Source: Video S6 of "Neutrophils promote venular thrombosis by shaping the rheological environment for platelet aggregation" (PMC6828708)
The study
The authors film small vessels in the cremaster muscle of living, anaesthetised mice, trigger clotting with light, and test what platelets, neutrophils and blood flow contribute. Inflammation is produced by injecting lipopolysaccharide (LPS) into the scrotum, usually 6 h earlier.

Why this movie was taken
It is the neutrophil-depleted condition, to be set beside movies of unstimulated and inflamed muscle. The mouse is wild type (C57BL/6J), inflamed, and depleted of neutrophils (anti-Ly-6G antibody in the methods). Platelets carry a fluorescent anti-GPIbβ antibody (DyLight 649) and appear grey to white; neutrophils are not shown. Clotting is induced by photochemical injury: FITC-dextran is injected into the blood and vessels are continuously lit at 488 nm. All types of microvessel in view were lit. Single panel; printed labels mark a venule and capillaries. The printed clock, read as h:min:s, runs from 25 s to 13 min 1 s. No scale bar is visible in the frames supplied.

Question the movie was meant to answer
In inflamed muscle without neutrophils, where and when do platelets accumulate in capillaries and venules after light injury?

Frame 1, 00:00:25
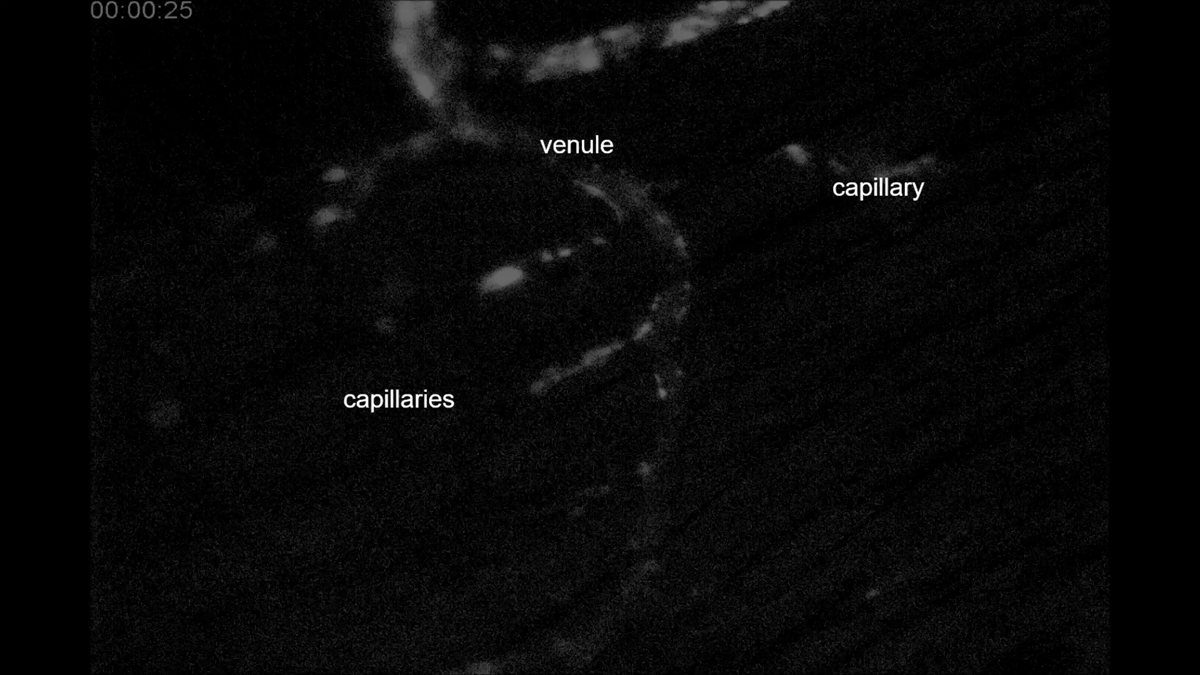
Capillaries run between the cremaster muscle fibres and drain into venules, and platelets normally pass through both without sticking because intact endothelium restrains them by releasing nitric oxide and prostacyclin. LPS has inflamed this muscle, which in other work makes endothelium more adhesive and procoagulant. Light absorbed by FITC-dextran in the plasma generates reactive oxygen species that injure the vessel lining, probably exposing or releasing adhesive ligands such as von Willebrand factor, which platelets bind through the GPIb complex. The antibody labels that complex's β subunit, so signal reports where platelets are, not whether they are activated or whether fibrin has formed. With neutrophils depleted, the movie asks where platelets still accumulate without them.

At 25 s the labelled venule is open to platelets and not filled by them: single platelets and short streaks, probably cells moving during the exposure, dot its faint curved course. Some side capillaries already hold more, with one compact, bright cluster and a beaded row leading toward the venule, and a nearly continuous file in the branch below. The larger unlabelled vessels upstream or downstream of the curve carry dense platelet signal. One frame cannot separate arrested platelets from passing ones, so persistence is the test of early capillary clotting.

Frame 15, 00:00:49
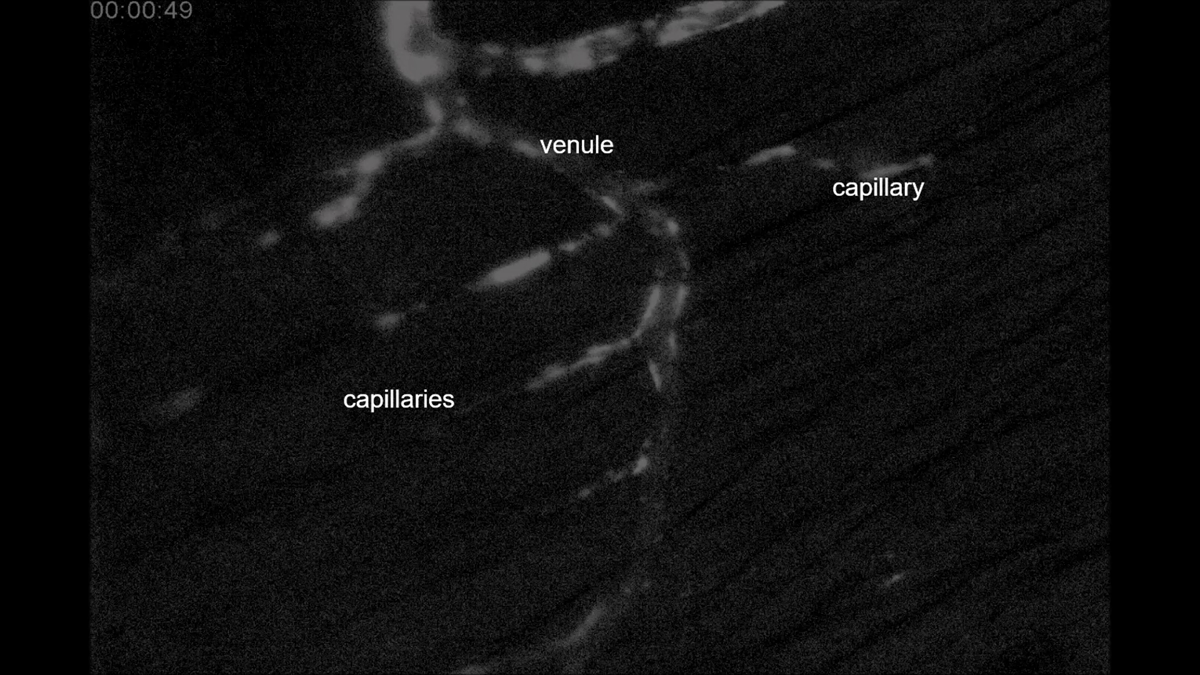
Platelets are arresting inside the capillaries, not just passing through, which is the persistence the first frame could not show. The compact cluster stays in its side branch for 24 s and lengthens by well over half along the vessel axis while its width hardly changes, probably because newly caught platelets can pile up only lengthwise in so narrow a tube. The branch below stays lined, and a small deposit settles at a third capillary mouth further down by 0:43.

Platelet strands also extend from the upper two mouths along the venule wall toward the large unlabelled vessel. Flow probably runs that way and draws tethered platelets out downstream, so that vessel is likely the drain. The upper strand reaches farthest at 0:43 and is shorter by 0:49, so its tip either detached or recoiled. Strands now lie along opposite walls with a darker lumen between, so the venule has wall deposits but is not filled. At least some streaks I first took for moving cells were therefore attached.

Early capillary arrest evidently does not require a normal neutrophil population, although depletion may be incomplete, as it often is with this antibody in other work [PMC7265525]. The whole field brightens in these first seconds, which may exaggerate the gain in faint branches.

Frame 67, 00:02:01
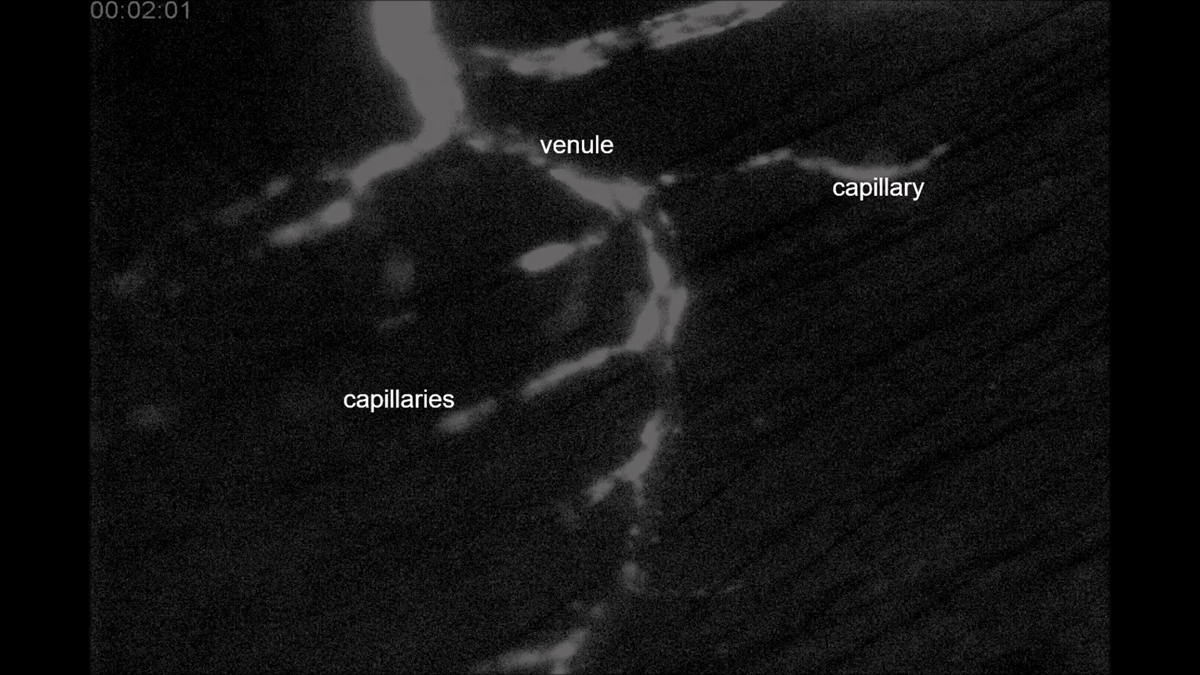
Platelets are now building thrombi in the venule itself, and these grow from the capillary mouths. At the uppermost mouth the wall strand first draws in to a plump knob by 1:07, then re-extends as a wedge that reaches across much of the lumen; the second mouth's strands thicken too, and the third mouth's small deposit elongates. All three extend toward the large unlabelled vessel, strengthening the inferred flow direction. Blood joining from each capillary, perhaps already carrying activated platelets and mediators, could seed the downstream wall; disturbed flow at the junction could also trap platelets. Sparse stretches and dark gaps remain, so complete occlusion is not shown.

The large vessel fills more uniformly with platelets, although signal saturation could hide a remaining channel. In the side capillary, the cluster loses about a quarter of its length between 1:07 and 1:13 as its upstream end shifts toward the venule, and the smaller deposit behind it fades at the same moment; the plumper plug then persists. A push of blood from behind fits both changes, though platelet contraction could also compact the cluster. Its earlier lengthening was therefore not sustained growth. The lower branch stays lined, and another platelet deposit appears farther upstream.

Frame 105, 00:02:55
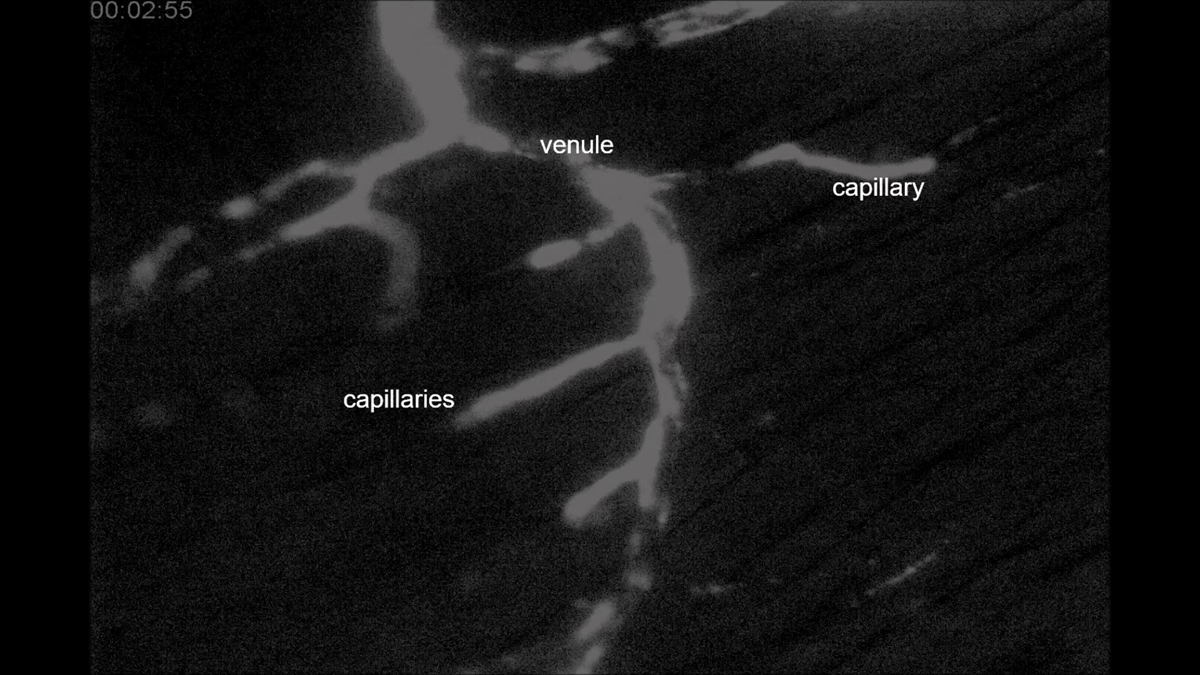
Venule thrombi are merging into a near-continuous platelet mass, while the part closest to the drain proves unstable. The opposing wall deposits of the middle venule close most of the dark lumen between them by 2:25, and the thrombus from the third capillary mouth lengthens downstream until it reaches them by 2:43. Platelets span the upper venule to the large vessel at 2:25, but by 2:31 this bridge has parted, leaving a stub at the large vessel and a broad plug upstream. Flow may have torn off an embolus, or platelet contraction may have pulled the strand back; no departing fragment is visible. Platelets then rebuild from both sides, and by 2:55 only a narrow gap separates stub and plug.

Capillaries consolidate at the same time. In the lower branch, separate platelet segments join into one unbroken rod, as expected if arrested platelets trap the next arrivals, and the labelled capillary's file thickens. Tributaries on the large vessel also fill. Between the muscle fibres, well away from the venule, a thread of platelets lodges by 2:49, so arrest there does not need contact with the venule thrombus. Flow has probably fallen, but signal cannot prove occlusion. Few or no neutrophils evidently still permits thrombus growth in both vessel types.

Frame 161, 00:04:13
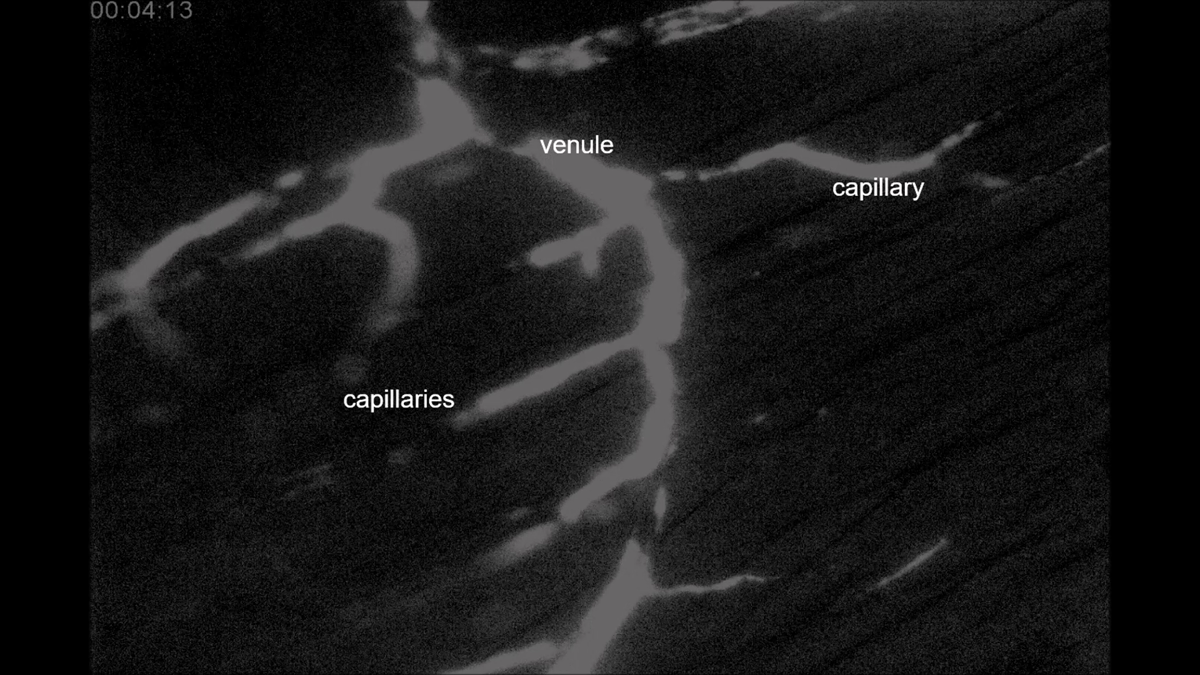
Inflamed vessels with few or no neutrophils can build a large platelet mass but do not always hold it, and here they lose much of it in one step. Up to 3:37 platelets fill the large drain and regrow the bridge from the venule until it spans the lumen. By 3:43 the drain's column is gone, leaving a blunt edge at the junction and scattered remnants beyond, and the bridge has torn to a thread. In the same 6 s the loose strands along the middle venule's wall vanish and the upstream segment thins. So simultaneous a loss suggests embolisation by a surge of flow or pressure, perhaps as the drain column gave way, although no fragment is seen leaving. Platelets regrow as a wedge into the drain by 4:13, so some blood probably still reaches the junction, while the bridge stays narrow.

Elsewhere platelets hold and consolidate. What remains in the middle venule is a solid cast continuous with the third capillary, and the venule's upstream segment refills separately, with a sparse gap between them. The side-capillary cluster joins the venule and a small offshoot fills; the labelled capillary's file lengthens at both ends. Narrow vessels probably retain platelets better because flow there is slower.

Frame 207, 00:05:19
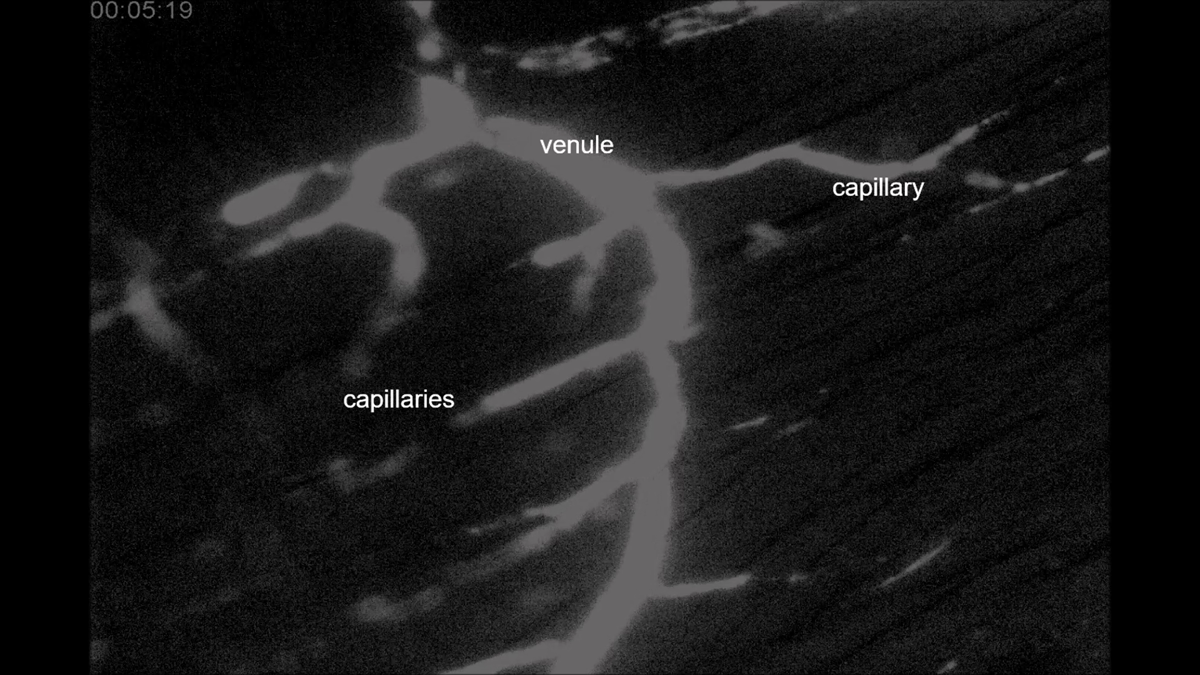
Platelets now join the venule's separate masses into one cast running from its upstream segment to the drain. The upstream thrombus grows along the sparse gap, meets the middle mass at about 4:43, then broadens across the lumen; the twice-torn bridge near the drain fills last, with only a notch left by 5:19. The third capillary now enters this continuous trunk as a forked, thinner branch. Platelets also close the gaps between the labelled capillary and the venule, and the side-capillary offshoot lengthens. Between the muscle fibres, isolated arrests multiply: a faint deposit beside the venule becomes compact and firm by 4:55, and a single lodged bead grows into a short rod from 4:37.

One tributary behaves differently. Between 4:31 and 4:43 its long, slender platelet column loses its upstream half and becomes a short, plump plug closer to the drain. Pressure from upstream probably drove and compacted it, perhaps helped by platelet actomyosin contraction. This weakens my suggestion that narrow vessels hold platelets better. The stretch behind stays largely platelet-free, and the drain's wedge does not regrow beyond its junction, so platelet delivery has probably fallen there, although other vessels could carry it away.

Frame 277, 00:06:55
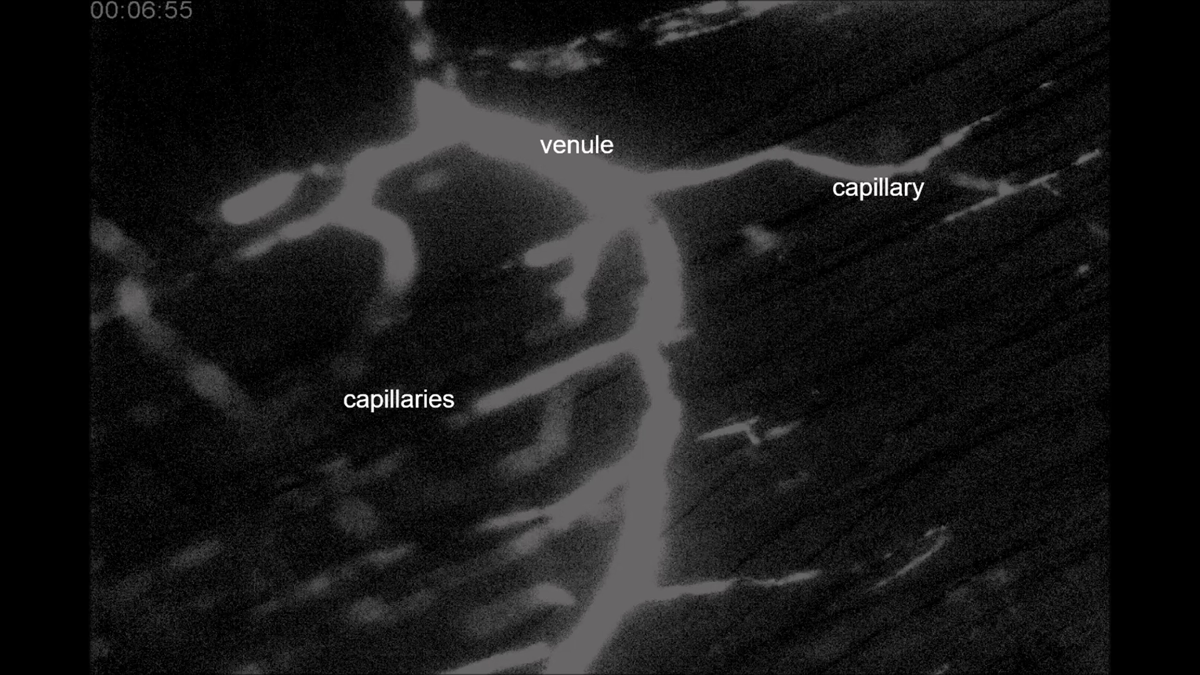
The venule's platelet cast now holds, and accumulation shifts to the smaller vessels feeding it. Platelets span the venule without the earlier tears, and the last notch beside the drain fills. Only the wedge's downstream end trims back to a sloping edge, by contraction or small losses, with no regrowth into the drain.

Platelets fill a connecting capillary off the lower branch. A faint deposit appears partway along it by 5:25, platelets reach the branch by about 5:49, and a column spans between branch and bend by 6:01; it then solidifies around the bend, away from the venule, by 6:49. The side-capillary offshoot likewise thickens and lengthens away from the venule, gaining a bulbous end, and a short hooked capillary fills farther down. If flow runs toward the venule, arriving platelets are probably stacking behind a blocked outlet. Platelets diverted through capillary connections could look similar. Either way, some blood was still delivering them.

Capillaries with no visible link to the cast gain platelets too: two rods between the muscle fibres become bridged by 6:49, and faint new deposits appear beyond them from about 6:25. Focus may exaggerate the blurred, deeper deposits, but the column's progressive filling favours real capillary clotting.

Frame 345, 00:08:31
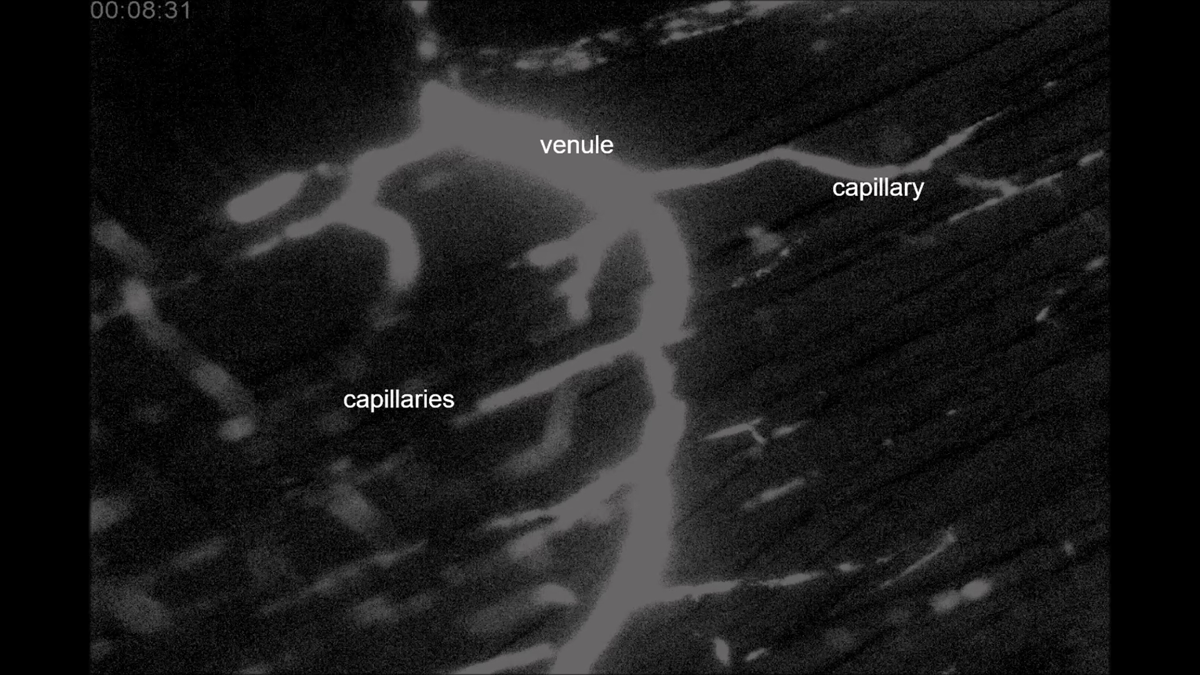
The venule cast has reached a plateau: its outline, the drain's sloping wedge and the columns just off it hold their shape for over 90 s. Platelets there probably cohere firmly, while blocked flow delivers few new ones. The connecting capillary's column and the side-capillary offshoot, both growing in my last note, have also stalled.

Platelets keep accumulating in the capillaries between the muscle fibres, where scattered arrests had already begun, and this is now the main site of growth. The thin capillary entering the lower venule extends its beaded file away from it, nearly reaching the older thread beyond by about 7:25. Faint deposits from the last interval become firm, including one rod by 7:37 and a pair by about 8:13; a bright new plug appears by 7:55, and a dotted file beside the venule forms by 8:25 to 8:31. Several have no visible link to the cast, so stacking behind a blocked venule cannot be the whole explanation. Local light injury or sluggish flow probably lets platelets arrest independently in each capillary.

Slow focus drift may reveal some deposits, but their staggered appearance favours real arrest; the newest could still be passing platelets.

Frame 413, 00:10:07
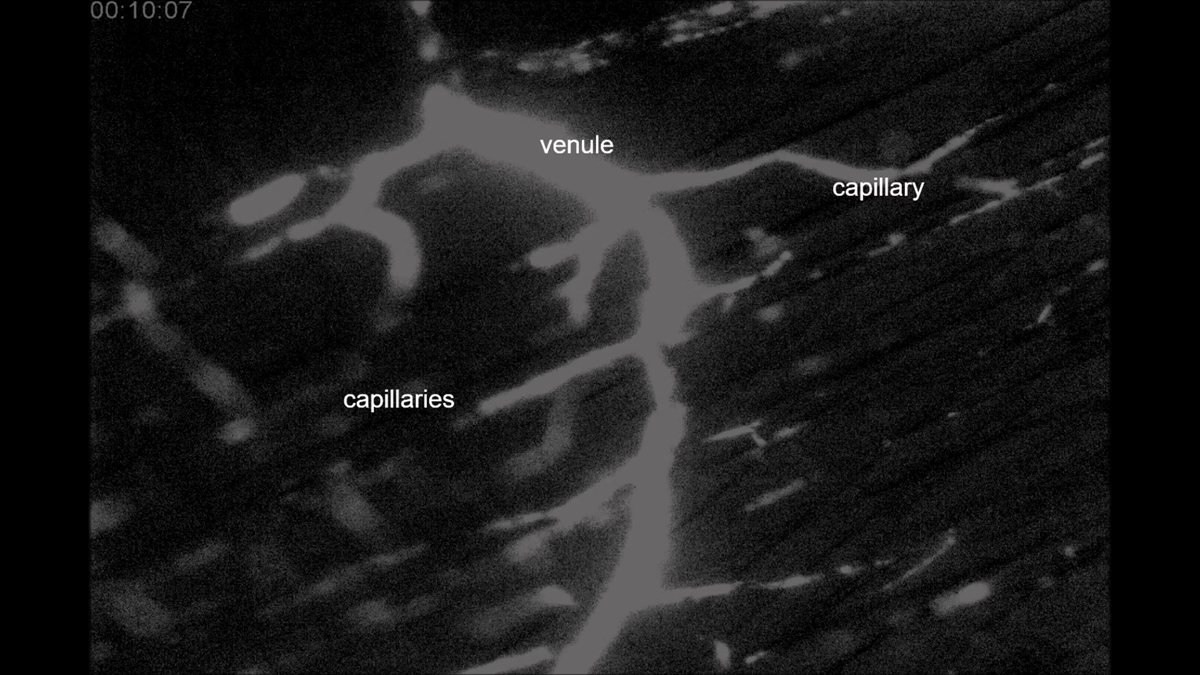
Platelets have now clotted another capillary, and this one turns out to drain into the venule. Its dotted file becomes a thin thread reaching the venule wall by 8:49 and is nearly continuous by 9:13. From about 9:37 platelets thicken it at the mouth, building a broad-based wedge fused with the cast by 10:07. So these were arresting rather than merely passing platelets, and this file was not truly separate from the cast. Filling began mainly away from the venule and then reached it, the reverse of simple stacking behind a blocked outlet; local injury probably caught platelets upstream, while residual flow carried more to the mouth.

Farther out, beads now line up toward another interfibre file, perhaps along the same capillary, and two touching deposits fuse into one rod by about 9:13. Most other isolated deposits persist. The side-capillary offshoot stays on its plateau. The older venule cast gains nothing, and the wedge at the drain shrinks by roughly a tenth, as if the platelets were slowly contracting or being shed at the edge. Late accumulation is therefore mainly capillary even without a normal neutrophil population.

